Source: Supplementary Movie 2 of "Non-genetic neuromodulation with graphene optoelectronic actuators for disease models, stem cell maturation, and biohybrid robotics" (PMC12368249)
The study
The authors coat glass with thin flakes of reduced graphene oxide, a material that converts light into electrical charge, grow neurons on it without genetic modification, and test whether light shone on the graphene affects the cells' activity.

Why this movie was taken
It is part of the single-cell light-targeting experiments on flat cultures. The cells are 3-week-old neurons derived from human induced pluripotent stem cells, grown on a graphene-coated surface and loaded with the calcium dye Fluo-4 (shown in grey, brighter when calcium rises). One brief, spatially confined light pulse is aimed at a single neuron; the paper gives a spot of about 2 µm and, for the related figure, 561 nm light. Imaging is by confocal microscope with weak 488 nm excitation; the methods give a 20x lens and 50–100 frames per second for such recordings. Single panel. The cell line (control or Alzheimer's mutant), pulse time, playback speed and scale are not stated for this file.

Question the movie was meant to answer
Does calcium change in the targeted neuron or in other cells of the field after the pulse, and if so, where and when?

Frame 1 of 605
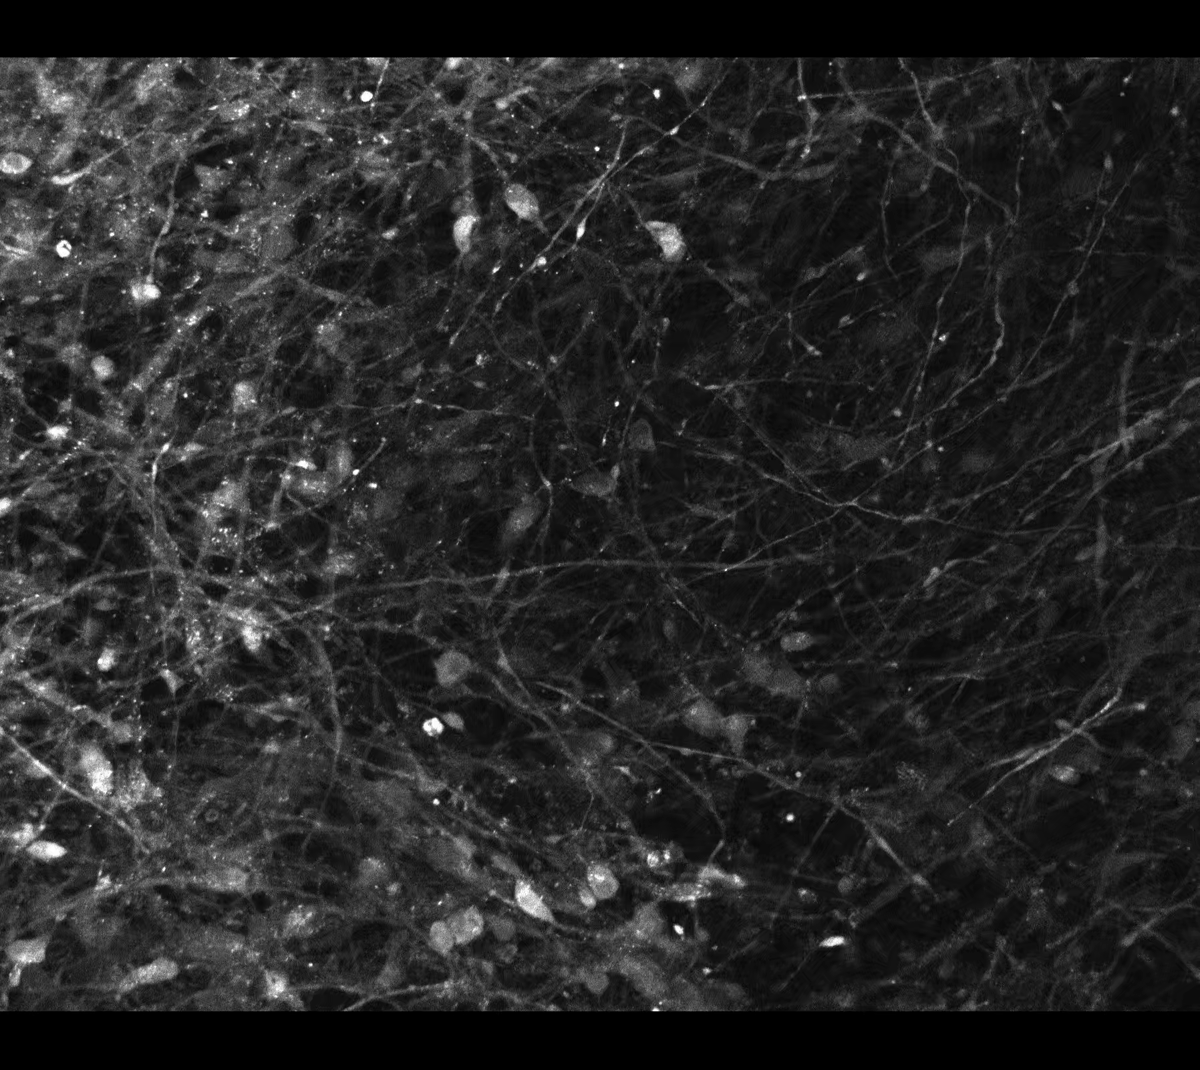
These human iPSC-derived neurons form a dense, flat network on graphene: rounded or tapered somata lie in a mesh of long, crossing neurites, some beaded and some gathered into bundles, so a signal has many possible routes between cells, although synapses cannot be seen here. At rest, a neuron pumps calcium out and into its stores, holding cytosolic levels near 100 nM. Depolarisation opens voltage-gated calcium channels, and Fluo-4 brightens within milliseconds, then dims over a second or so as pumps and exchangers clear the ion. The experiment asks whether charge generated in illuminated graphene can depolarise one unmodified neuron enough to start this sequence, and whether synapses then pass activity to its partners.

The network looks to be at baseline: most somata in the centre are dim, with neurites faintly outlined, and no cell or group stands out as a coordinated response. A few bright somata may hold more calcium, but may equally have taken up more dye; the small, very bright round bodies are probably dying cells, debris or compartmentalised dye. Because Fluo-4 is not ratiometric, and cell density and illumination or focus may differ across the field, only each cell's change over time will report activity. One frame cannot exclude spontaneous firing.

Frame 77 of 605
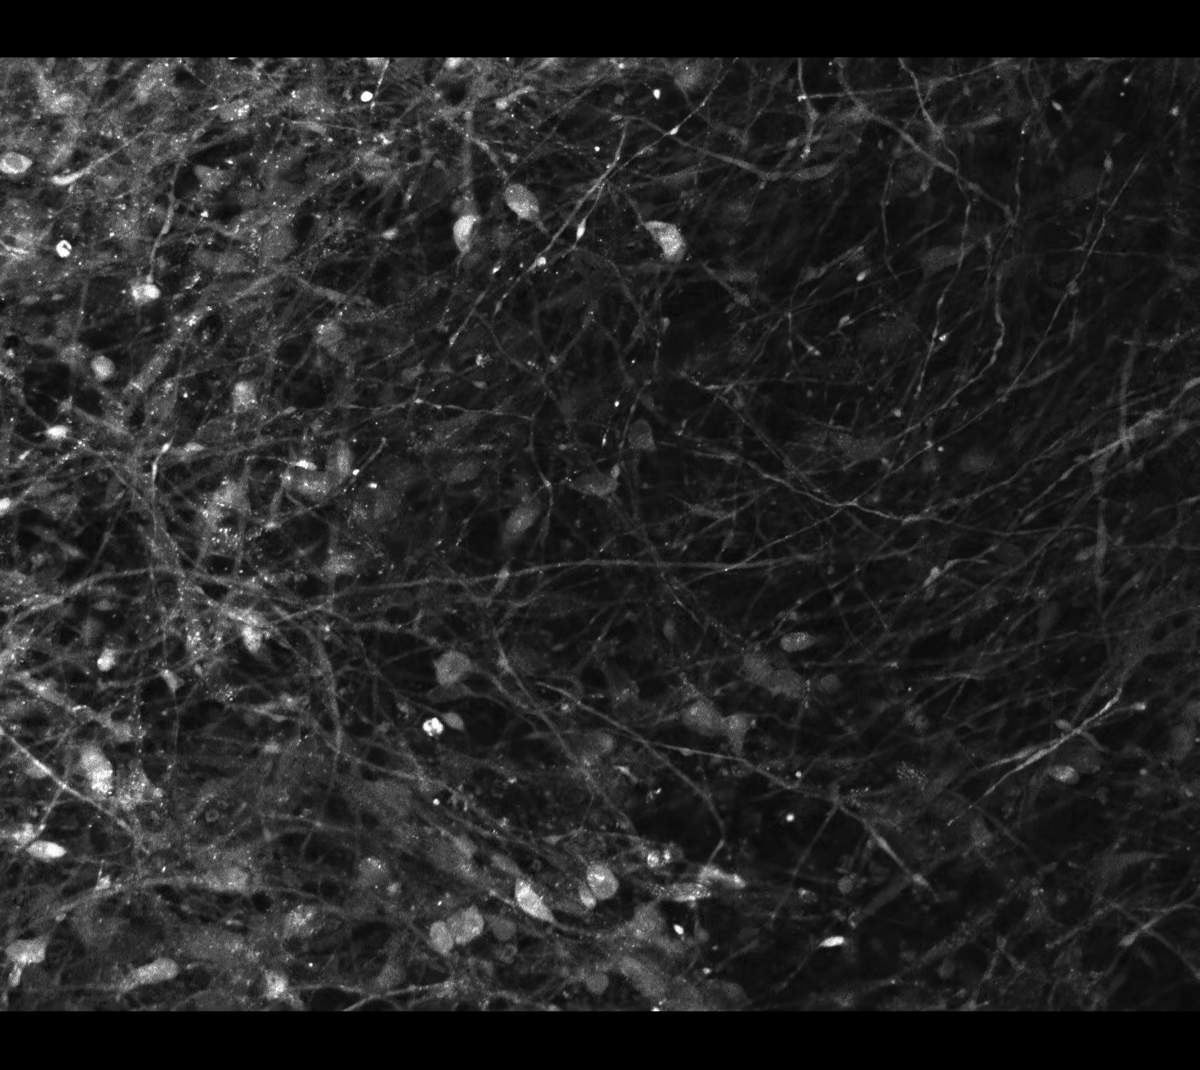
The network stays at rest over this interval: no soma or neurite shows a calcium rise that stands out from frame-to-frame flicker, and no activity spreads from cell to cell. Calcium entry and clearance therefore appear balanced in most cells, with neither the light pulse nor spontaneous firing having produced a detectable response. Some neurites look slightly fainter or sharper, but this small, patchy change fits bleaching or a slight focus shift better than falling calcium.

The somata that were bright at the start remain about as bright, which argues against their having been caught in a brief transient. Heavy dye loading or chronically raised calcium is more likely, and the small, intense bodies are equally steady, as expected of dying cells or trapped dye. Single action potentials could still go unseen, because in a soma they may raise Fluo-4 only slightly. This quiet stretch gives each cell its own baseline for judging any later response.

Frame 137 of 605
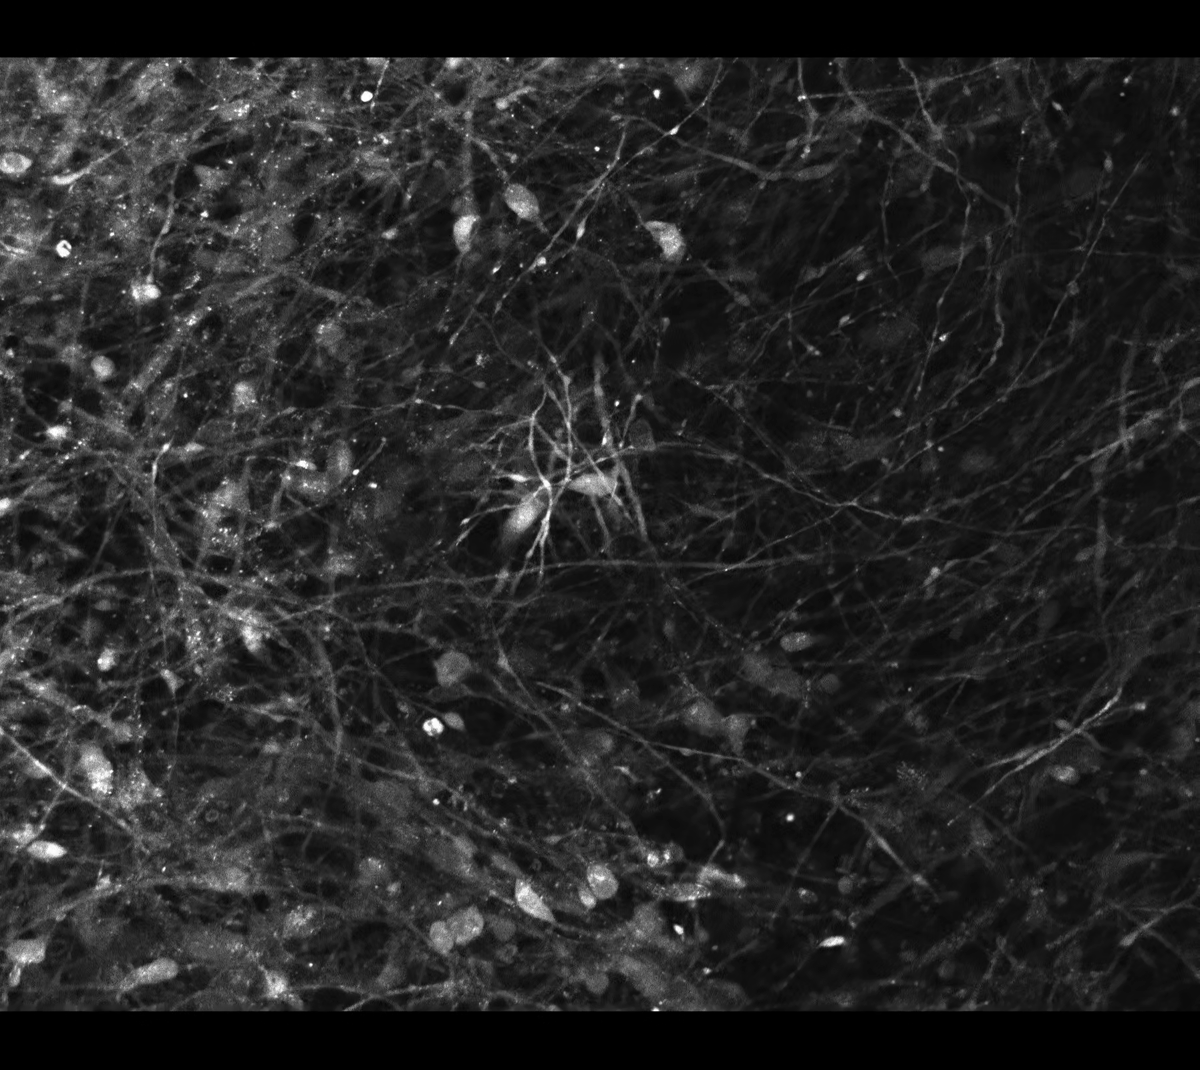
A local calcium rise has begun in the central network and is spreading outward from one small site. Between frames 115 and 117 short segments of several neurites light together at a crossing between two dim somata, all within about one soma length, and the signal then extends along neurites in several directions. One soma follows from about frame 119, first on the side facing the crossing; the other climbs steeply only from about frame 125. Distant cells hold their baseline, so this is not a network-wide burst. So abrupt and focal an onset fits the light pulse, although the pulse itself is not visible and its timing is unstated.

Calcium is probably entering through voltage-gated channels, perhaps amplified by release from stores. By frame 137 the edge lies only about two soma lengths from the onset. An action potential would cross this distance within milliseconds, so the gradual, roughly radial advance, which reaches separate processes and both somata, looks slower and less cell-bound than spiking in one neuron. A diffusing signal such as glutamate or ATP could explain it, as could regenerative store release; leakage through membrane stressed by focused light is also possible. Synaptic relay cannot be excluded.

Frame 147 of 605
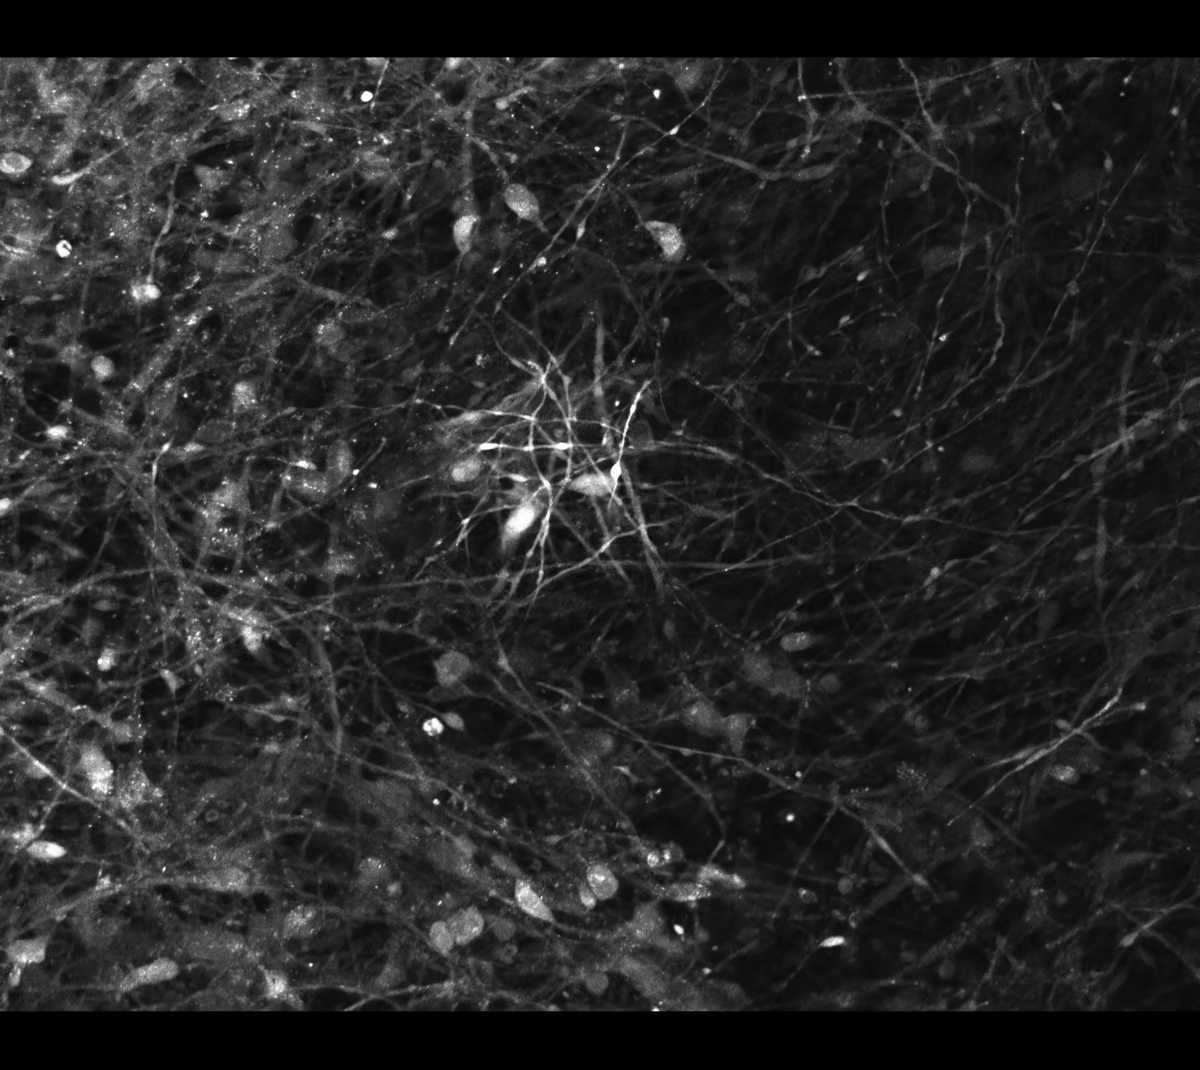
The calcium rise keeps recruiting processes and cells at its edge. A third soma, indistinct at frame 137, emerges beside the cluster by frame 144 and is brighter at 147. One of the first two somata brightens strongly while its neighbour changes less, so cells in the zone differ in entry, store release or dye loading. A beaded neurite lights first at one varicosity around frame 140, then along its length. Another, with a swelling, brightens sharply by frame 144; such thin compartments have a high surface-to-volume ratio, so modest entry raises calcium steeply.

Several crossing neurites light mainly within a roughly shared boundary, which favours a spreading extracellular signal such as glutamate, ATP or potassium over spikes travelling along one cell's axon. Yet a dim soma at the cluster's edge barely responds, so proximity alone is not enough; receptor expression or depth may differ. The earliest neurites have not clearly dimmed, suggesting continuing entry or release, or slow clearance. More distant somata remain at baseline.

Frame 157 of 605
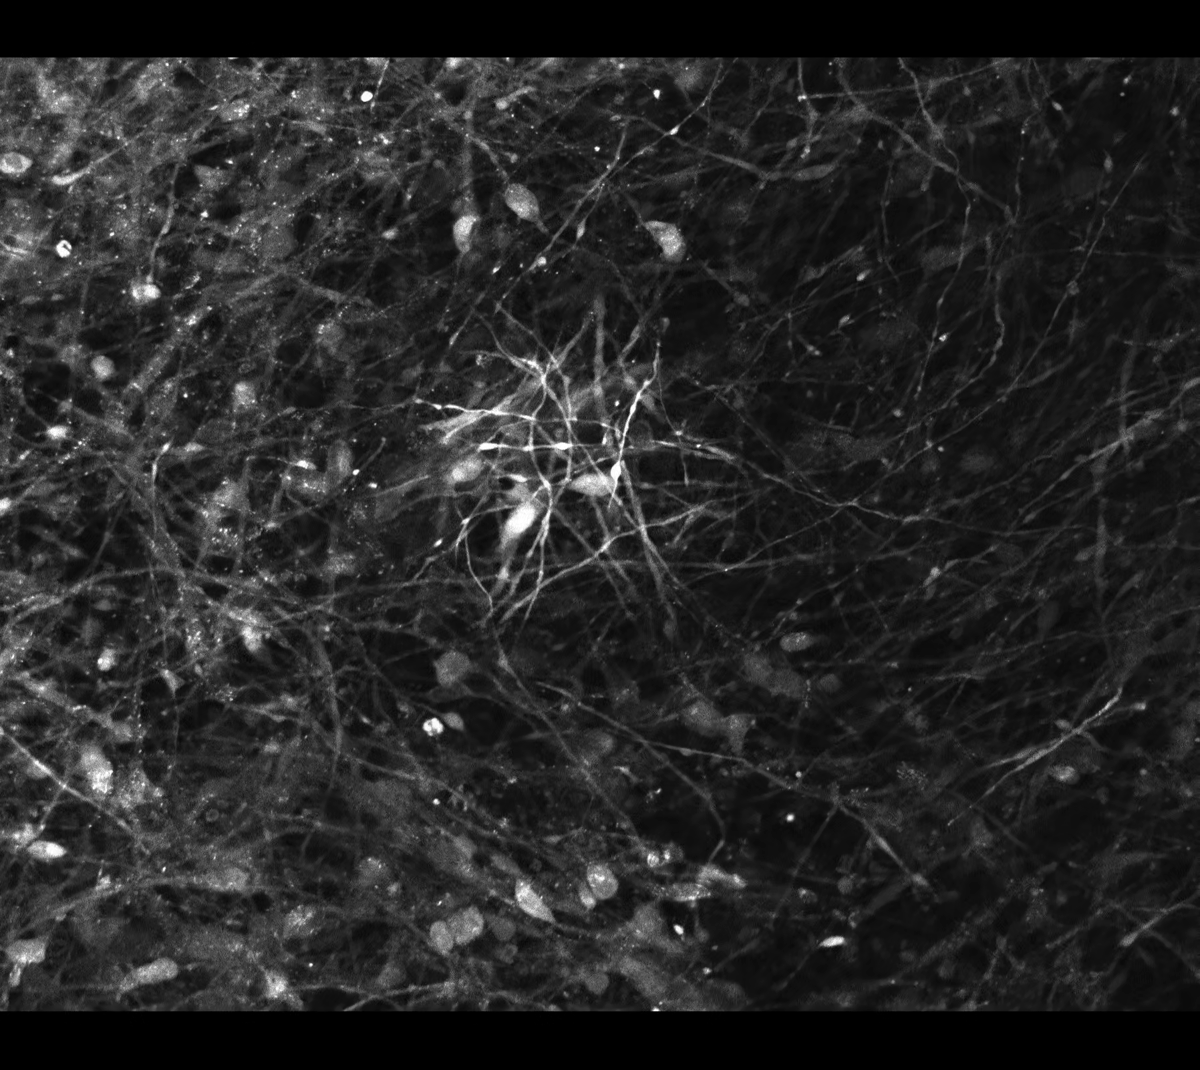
The calcium front is still advancing outward, now mostly by lengthening the active stretch of neurites already partly lit. Below the brightest soma, a thin curved neurite lights progressively away from the centre, and the beaded neurite on the opposite side extends its active stretch outward. A broad, frayed process or bundle beside the third soma brightens by frame 152, followed by fainter fibres around the rim. Because the distal parts of the same fibres light later, this supports a slow advance over a spike, which would fill each axon almost at once. A diffusing transmitter reaching successive membrane segments, or regenerative store release within each process, would both fit.

The three somata and the central neurites stay bright, with no clear recovery, so calcium entry or release probably still matches clearance there. The isolated tapered somata beyond the front hold their baseline, showing that the response remains local but involves several cells.

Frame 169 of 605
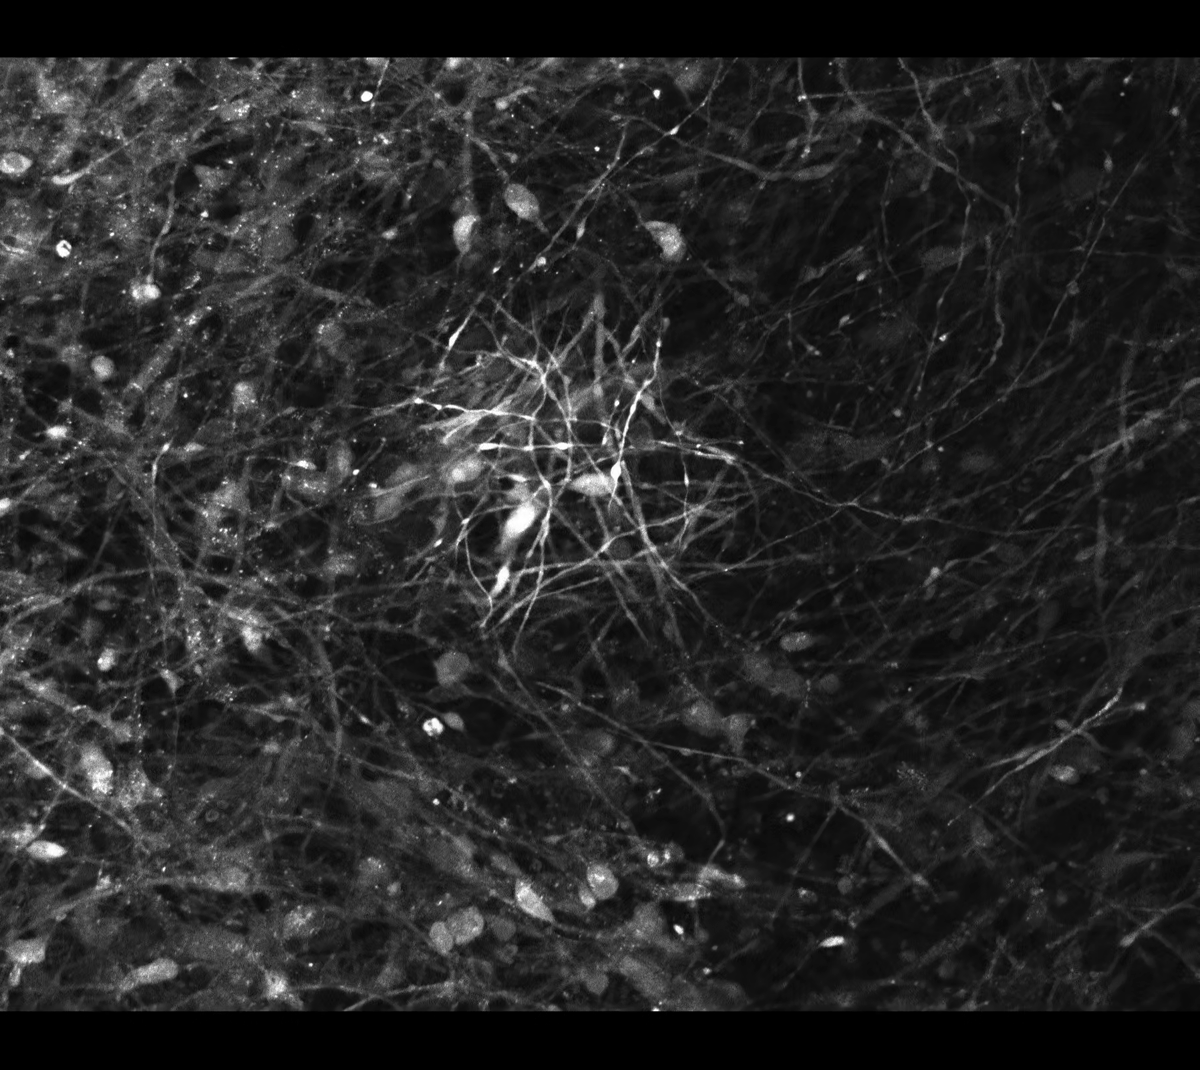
The calcium rise is still recruiting new compartments at its rim while the centre stays loaded. On the side nearest the isolated tapered somata, a swelling on a previously faint neurite starts to brighten around frame 163 and is intense by 169, while most of that fibre beyond it stays dim. It has no obvious lit link to the active cluster, which favours an extracellular signal reaching it over calcium travelling inside one cell, although a connection outside the focal plane could be missed. Another swelling, in line with the process below the brightest soma, also rises strongly, and a broad, pale cell body or process beyond the third soma becomes clearer. Fine fibres on the opposite rim fill in too.

The three somata and early neurites show no obvious decay, so sustained entry, store release or slow clearance remains likely. Even the isolated somata close to the new edge hold baseline, so the signal has either not reached them or is too weak there.

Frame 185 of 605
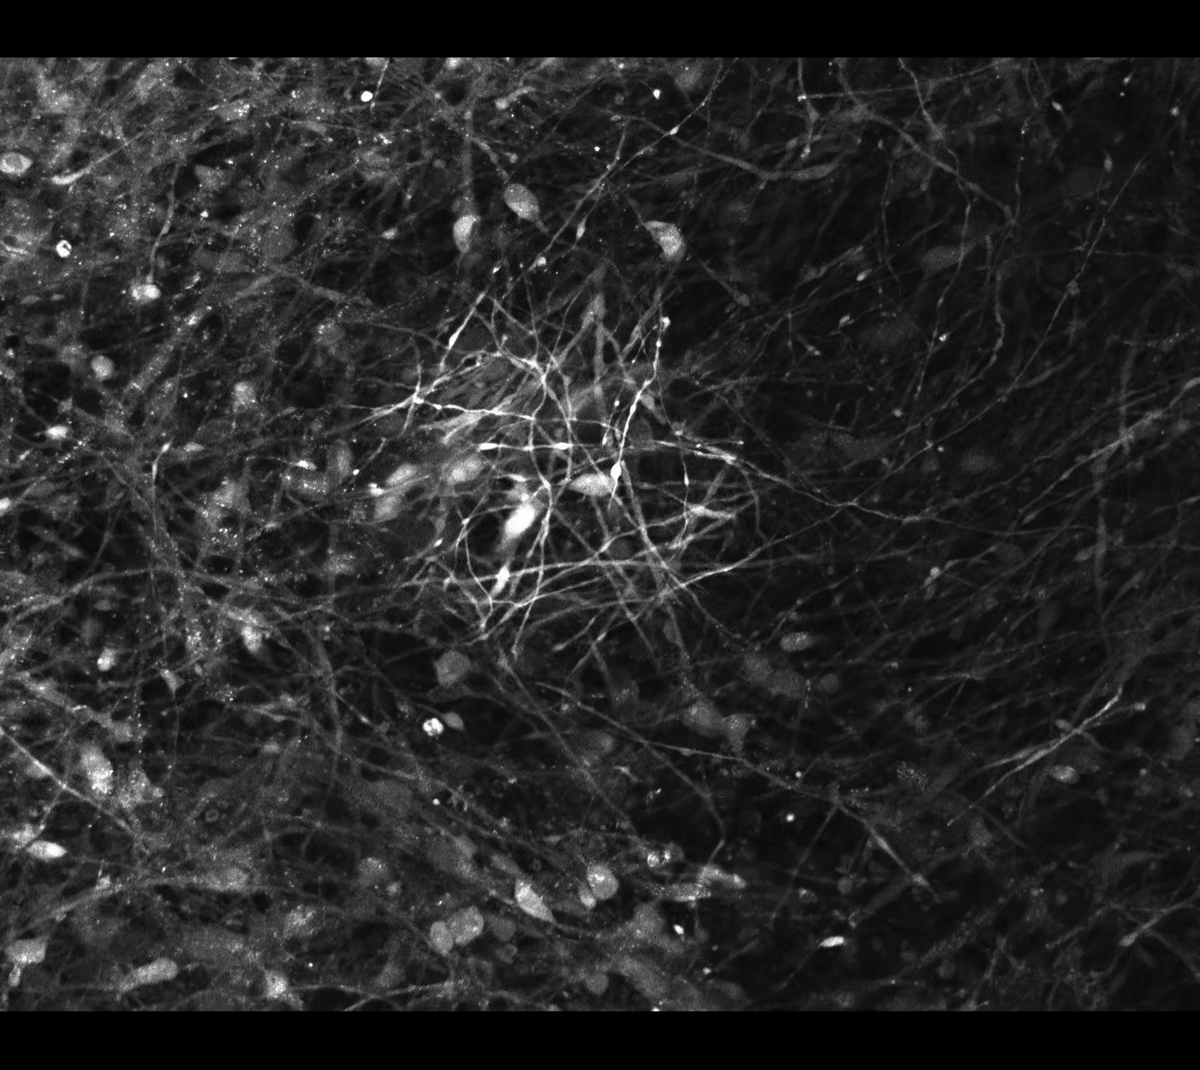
The calcium rise is still moving outward, and its rim now includes more cell bodies as well as fibres. Two pale somata beyond the third soma, only just emerging before, brighten together and stand out clearly by frame 177. Nearby, the beaded neurite fills past its bright varicosity, which turns out to be a branch or crossing point: its outward continuation and side processes light by frame 177. On the opposite side, a branched process and long fibres crossing the lower rim also gain calcium, and the beaded neurite near the tapered somata brightens at a swelling further out.

Recruitment of differently oriented fibres on several sides still fits a diffusing transmitter best, probably with store release or secondary transmitter release sustaining it, though synaptic relay could contribute. The central somata and neurites remain loaded, so clearance has not yet overtaken entry or release. The tapered somata, and a large round soma just beyond the lower rim, stay at baseline, so the response is still bounded.

